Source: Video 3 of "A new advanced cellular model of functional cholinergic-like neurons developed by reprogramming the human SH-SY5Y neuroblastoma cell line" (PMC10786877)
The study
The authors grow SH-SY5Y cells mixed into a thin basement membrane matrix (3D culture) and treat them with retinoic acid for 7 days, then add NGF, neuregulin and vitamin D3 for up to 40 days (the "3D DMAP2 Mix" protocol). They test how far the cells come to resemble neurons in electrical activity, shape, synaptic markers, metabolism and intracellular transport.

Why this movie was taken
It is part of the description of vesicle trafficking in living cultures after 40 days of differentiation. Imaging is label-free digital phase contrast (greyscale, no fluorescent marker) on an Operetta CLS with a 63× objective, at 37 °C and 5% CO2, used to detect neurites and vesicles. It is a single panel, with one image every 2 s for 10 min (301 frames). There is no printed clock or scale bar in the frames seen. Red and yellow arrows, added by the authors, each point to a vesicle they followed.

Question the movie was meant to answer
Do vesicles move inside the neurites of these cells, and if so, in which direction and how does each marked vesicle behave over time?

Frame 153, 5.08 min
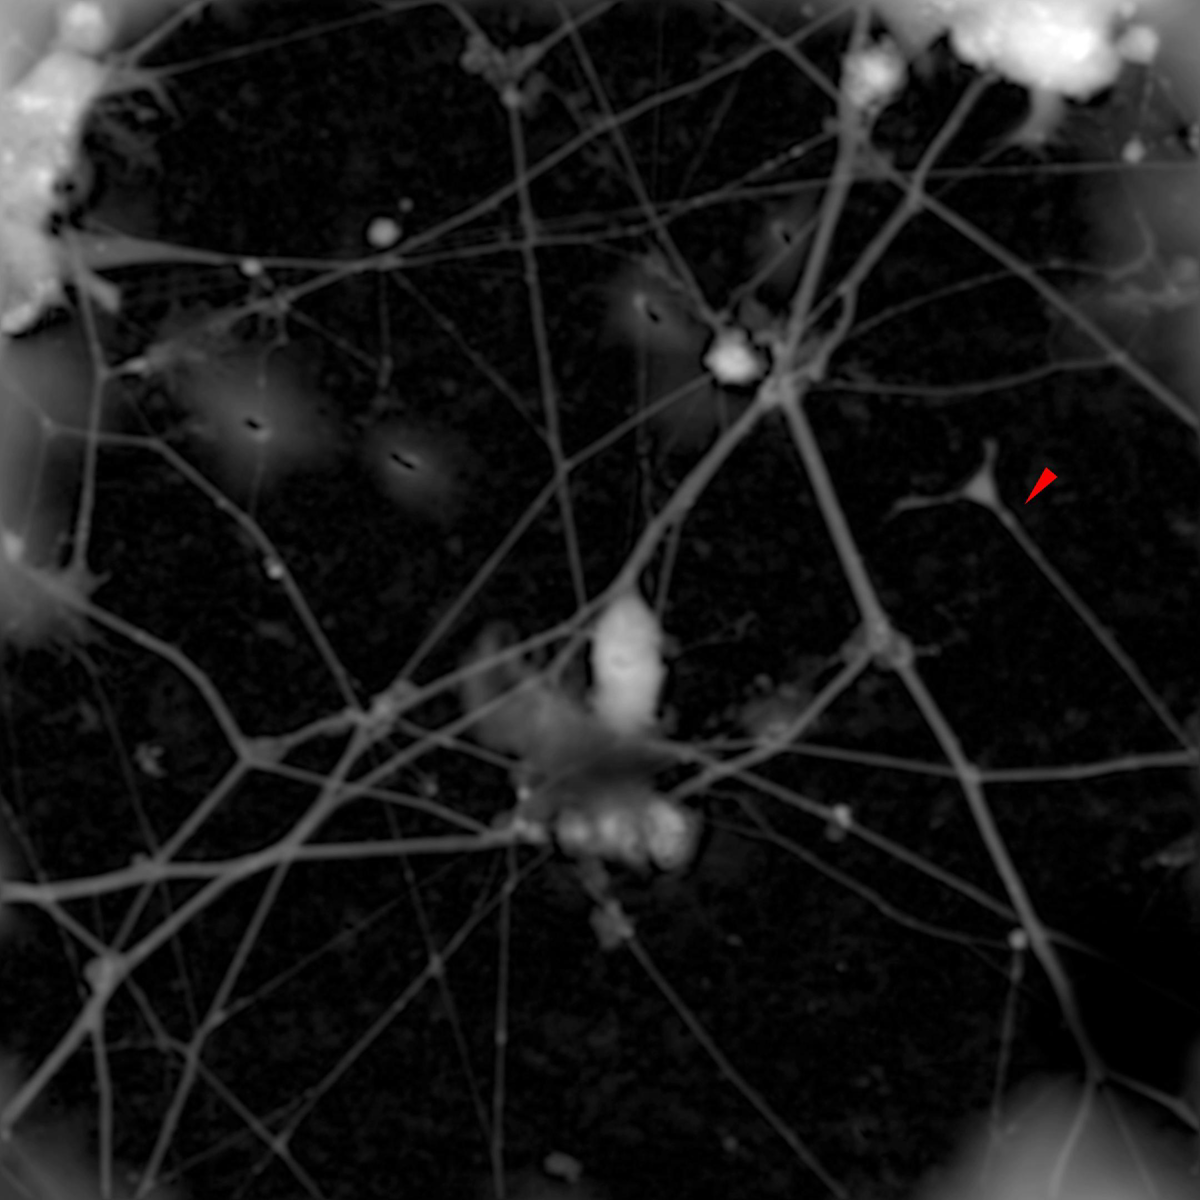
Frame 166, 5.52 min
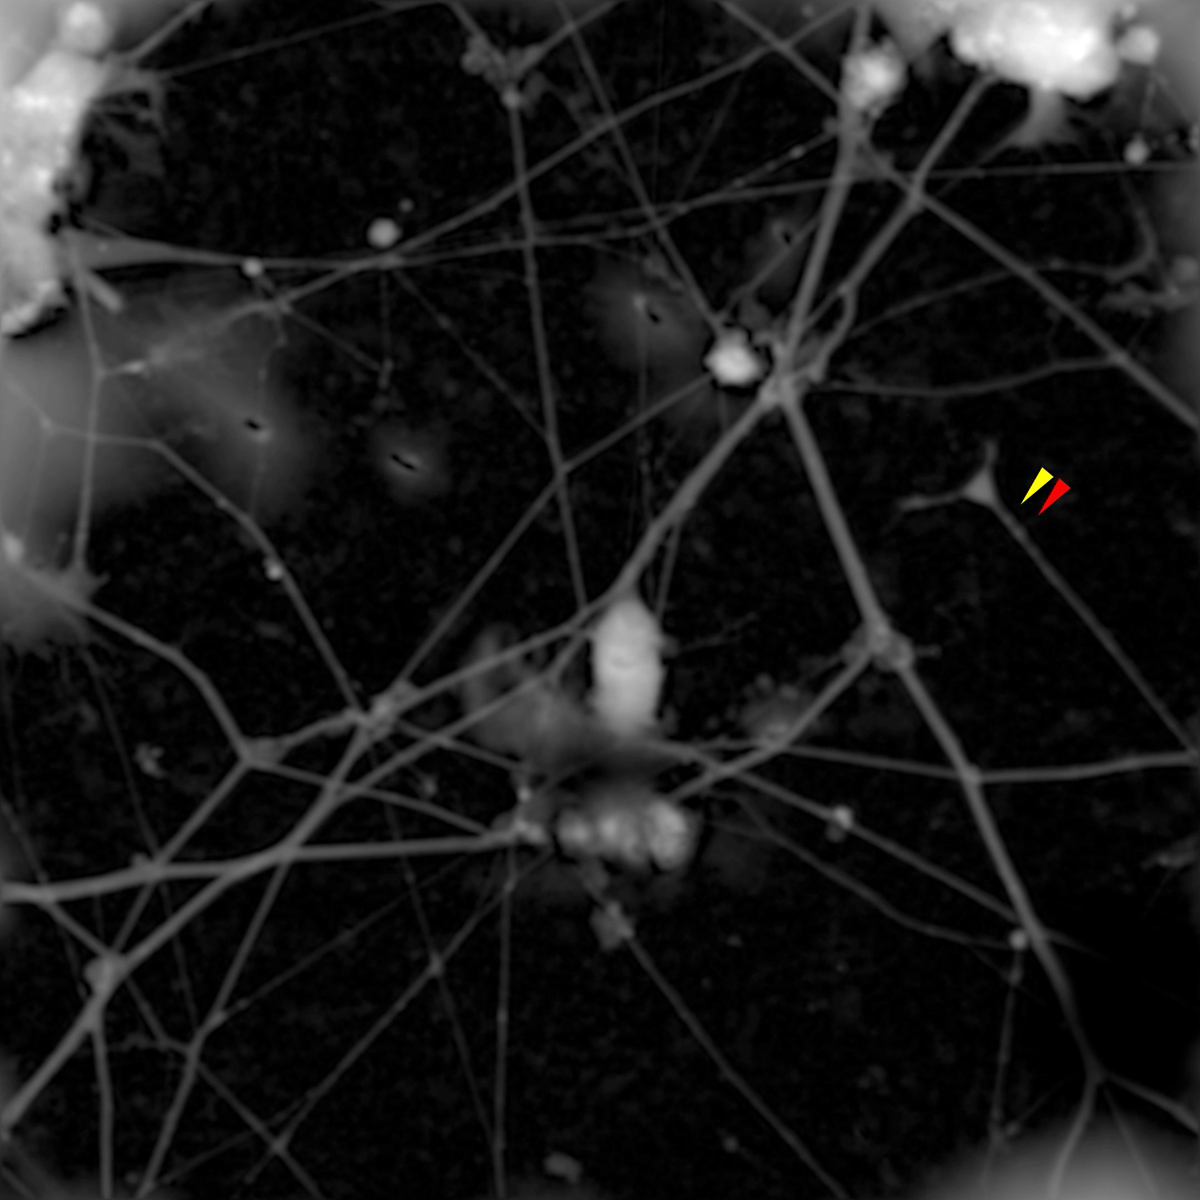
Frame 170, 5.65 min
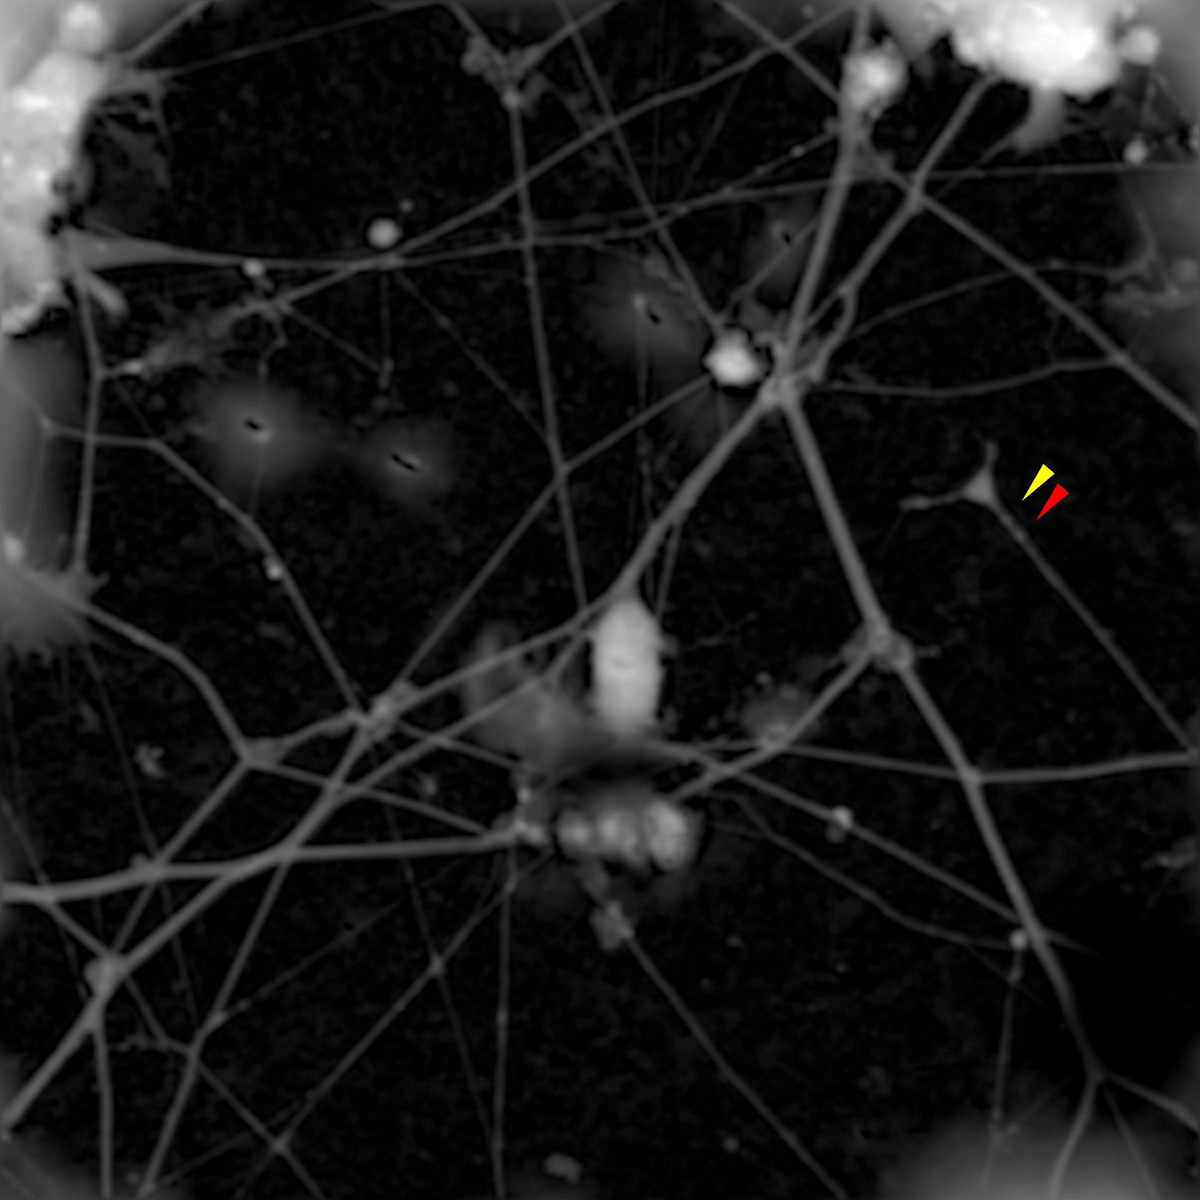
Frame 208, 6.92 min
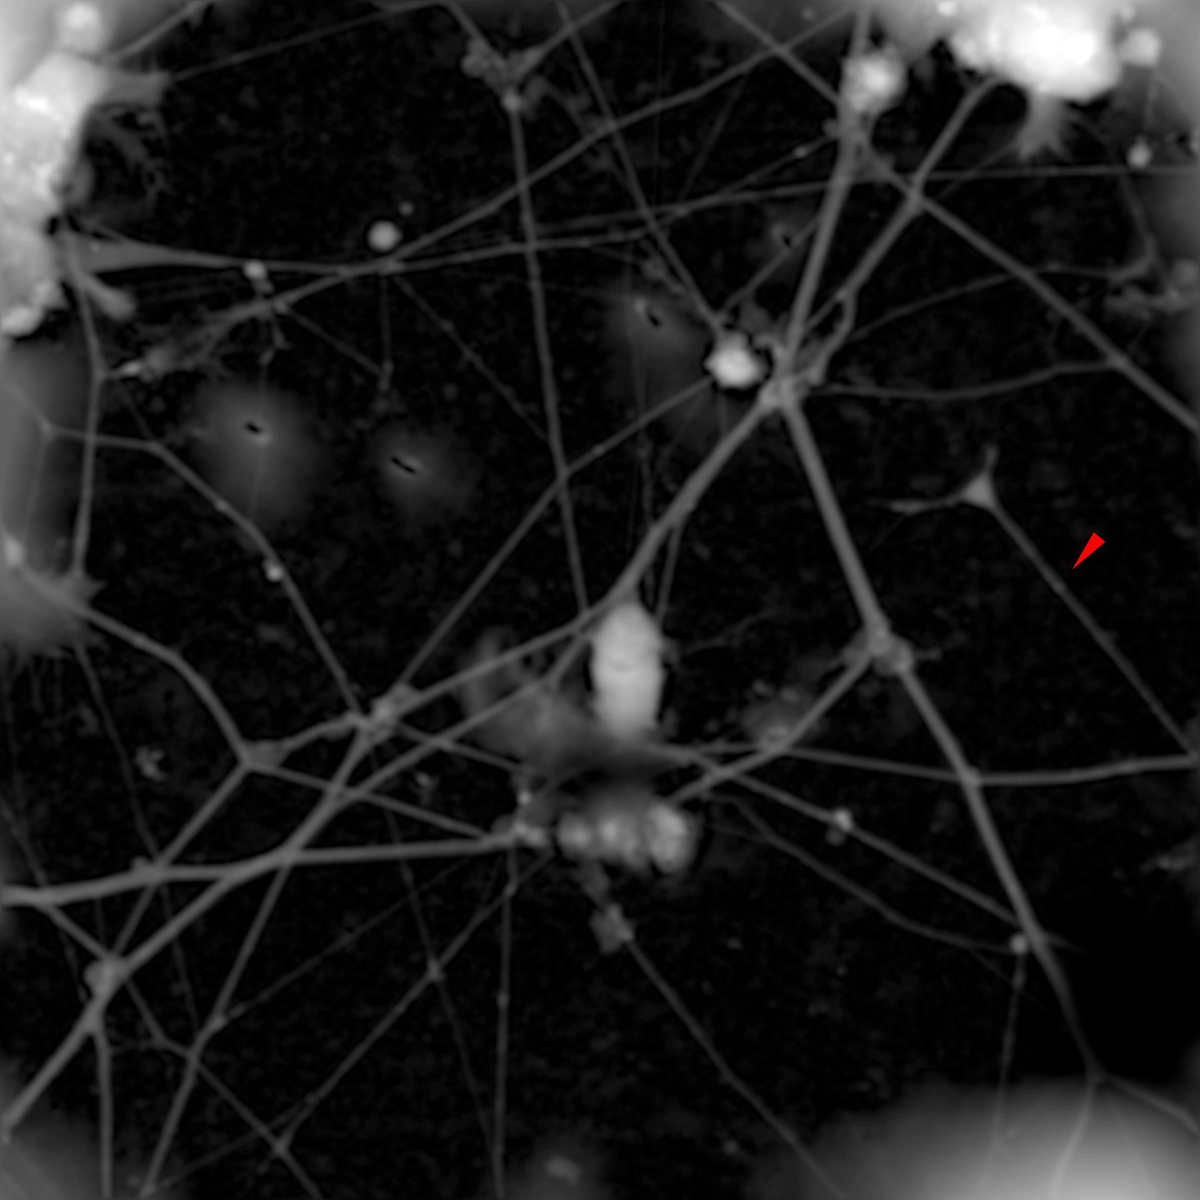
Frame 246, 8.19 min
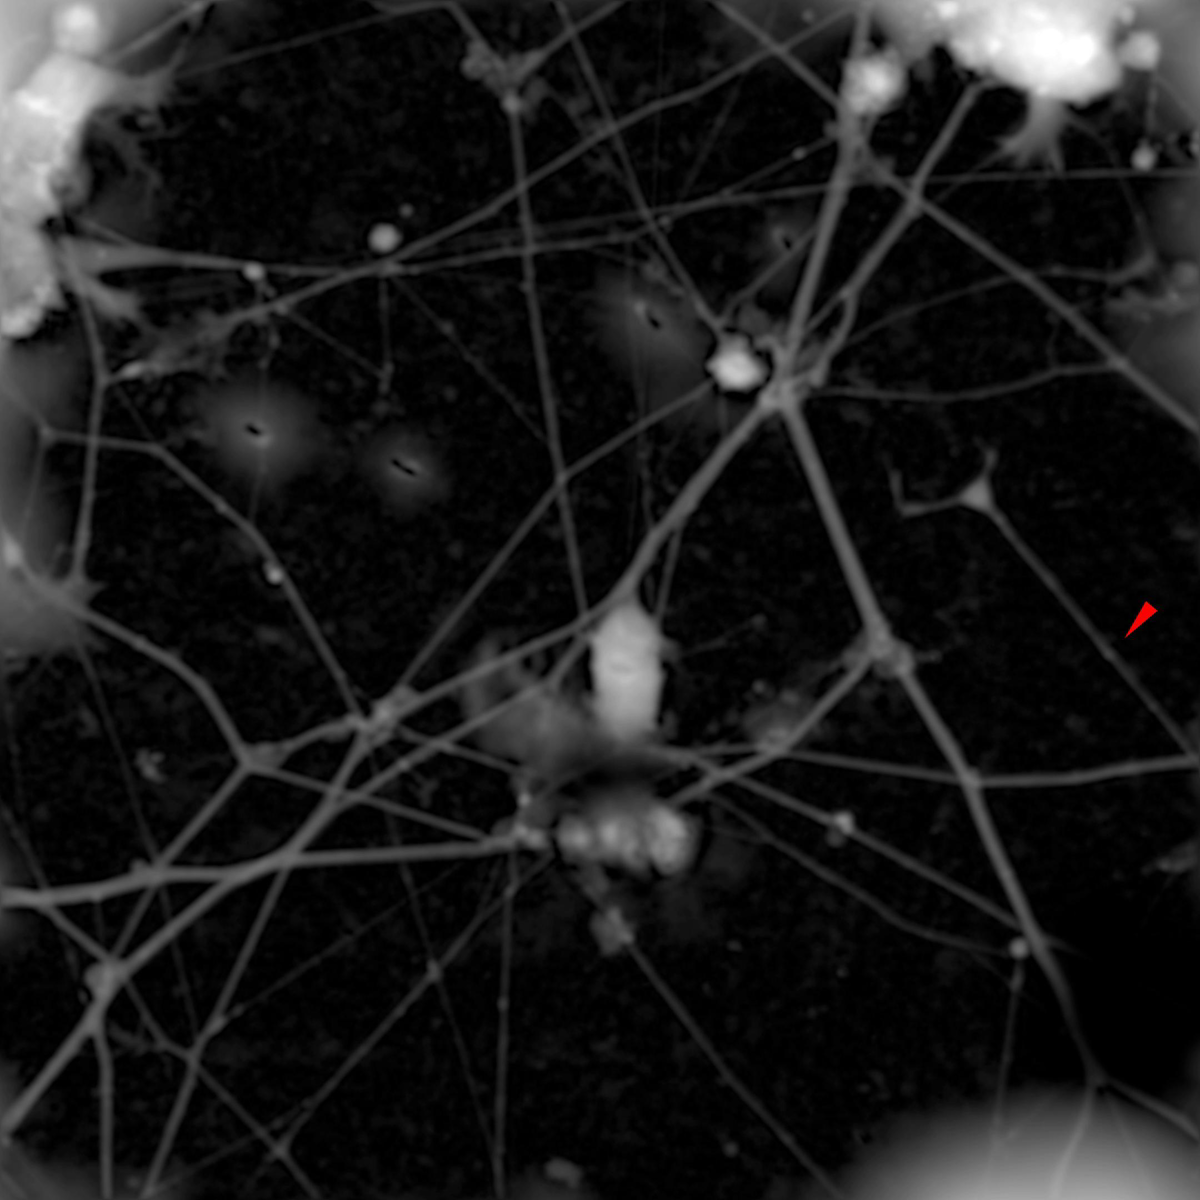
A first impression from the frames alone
The ending releases cargo repeatedly, and its neurite polarity conflicts with the authors' direction labels. The frames show a small ending with mobile arms and no visible soma, and cargo leaving it at about 4.9 and 7.8 min. The authors call this direction anterograde. A small free ending with probing arms is typical of a growth cone, from which departing cargo would be retrograde (established knowledge). Inference: either the labels are reversed, or a soma lies out of the plane, or the cell's polarity is unusual. The biological meaning of the movie depends on this.

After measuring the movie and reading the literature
Vesicle "leaving the soma" probably leaves a neurite tip
In the one neurite followed in this film, the vesicle that the authors describe as travelling outward from the cell body leaves a 4–5 µm, blind, probing ending with no visible cell body, so it is probably travelling inward and the direction labels are probably reversed, although the true cell body was never seen.

The tests that would decide this cannot be run on these data: there is no nuclear stain, z-stack or polarity marker, the far end of the neurite is outside the field, and an attempt to calibrate direction on nine other neurites failed. Everything below concerns one ending in one movie.

What is seen is clear. After drift correction, a kymograph along the neurite shows bright cargo leaving the triangular ending twice in ten minutes. The first packet emerges at about 4.5–5 min and divides just outside. One part, the authors' red vesicle, travels 42 µm away with pauses and bursts; the other, their yellow vesicle, turns round within about 7 µm and re-enters. A second, unmarked packet leaves at about 7.8 min and covers 18 µm. The arrows do not touch the measured strip, and static beads on the shaft rule out drift.

The ending is 4–5 µm across, against 22 x 11 µm for a soma-like body in the field, with no halo close by. Both arms end blind; the left one continually re-forms filopodia. Video 1 shows at least two comparable tips on processes whose somata are visible. This looks like a neurite terminal. Against an active growth cone, it does not advance, and the paper checks-day neurites structurally stable.

The paper takes the opposite view. Fig. 4A and the video legend call movement away from this ending anterograde, and return to it 'backwards to the soma'; the text uses it to illustrate a check-point in the first 20 µm of a neurite. The passages read give no soma criterion. If the ending is a terminal, both labels are reversed and the yellow vesicle turned at the distal exit. The 164-vesicle count is not tested here, because the other neurites are not shown.

The biology would then be ordinary: endosomes and lysosomes move mostly retrogradely in human axons, and autophagosomes leave distal axons for the soma. Unusual microtubule polarity would not change the labels, since anterograde is defined by the soma.

Still open: a cell out of plane (about 10%) or a tiny soma or fragment (about 8%). Faint tracks run both ways, the inbound ones barely above control lines, so traffic alone cannot prove polarity. Cargo, motor and the cause of the split are untested. I put reversed labels at about 80%. The value is mainly a caution about one published example; a z-stack with a nuclear stain would settle it.

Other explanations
R1. A cell body lies above or below the ending, or an arm continues out of plane to one (about 0.1). For: 3D matrix, single plane, upper arm ends abruptly. Against: no halo at 5–6.6 µm, while other thick bodies in this field do show blurs; the upper arm ends in a sharp bulb with faint filopodia. Wider or fully out-of-range bodies are not excluded.
R2. The triangle is itself a very small or shrunken soma, or belongs to an anucleate fragment (about 0.08). For: triangular with three processes, like a miniature multipolar cell; bright in phase. Against: 4–5 µm leaves little room for a nucleus (established knowledge), and the soma-like oval is 22 x 11 µm (1 body measured). If a fragment, neither label applies.
R3. A true terminal with unusual microtubule polarity. Not tested, and it does not rescue the labels: anterograde is defined relative to the soma, so cargo leaving the tip is still retrograde. Mixed polarity would only change the motor.
R4. Artefact of drift, arrows or focus (under 0.02): motion is along the shaft past static beads after drift correction, with arrows at least 28 px away.

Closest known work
Nearest: PMC10896695 (opened, passages): human iNeuron axons; endosomes and lysosomes mainly retrograde. Same direction as proposed here; there cargo is labelled and polarity known. What is left as new here is only the conflict between one published example's labels and its morphology.
PMC10786877 (opened; source): same cargo and neurite, opposite assignment of the soma end.
PMC11455771 (opened, passages): autophagosomes leave distal axons retrogradely. Same route; cargo identified there, not here.
PMC3337222 (opened, passages): growth cones internalise membrane into tubules and 0.5–1.25 µm vacuoles, mostly stationary, occasionally fast. Possible cargo source; does not follow label-free exit along the shaft.
PMC11699562 (opened, passages): SH-SY5Y-derived axons 90–95% plus-end-out, dendrites ~80%. Same cell line; EB3 comets, not cargo.
PMC4814528 (abstract only): pre-axonal exclusion zone at the axon hillock, the concept the source invokes.
No comment on the source labels turned up, but none of my searches looked for one specifically.

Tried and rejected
Greedy tracking of the red vesicle jumped onto a static bead; its numbers were discarded for a best-path track between chosen endpoints. A first kymograph used too narrow a search band and was redone. Kymographs of nine other neurites show traffic both ways but none could calibrate direction against a certain soma: this control failed. Tip-position thresholds for the arms were noisy; arm motion is judged by eye. A test for advance of the ending found none, which speaks against active growth.

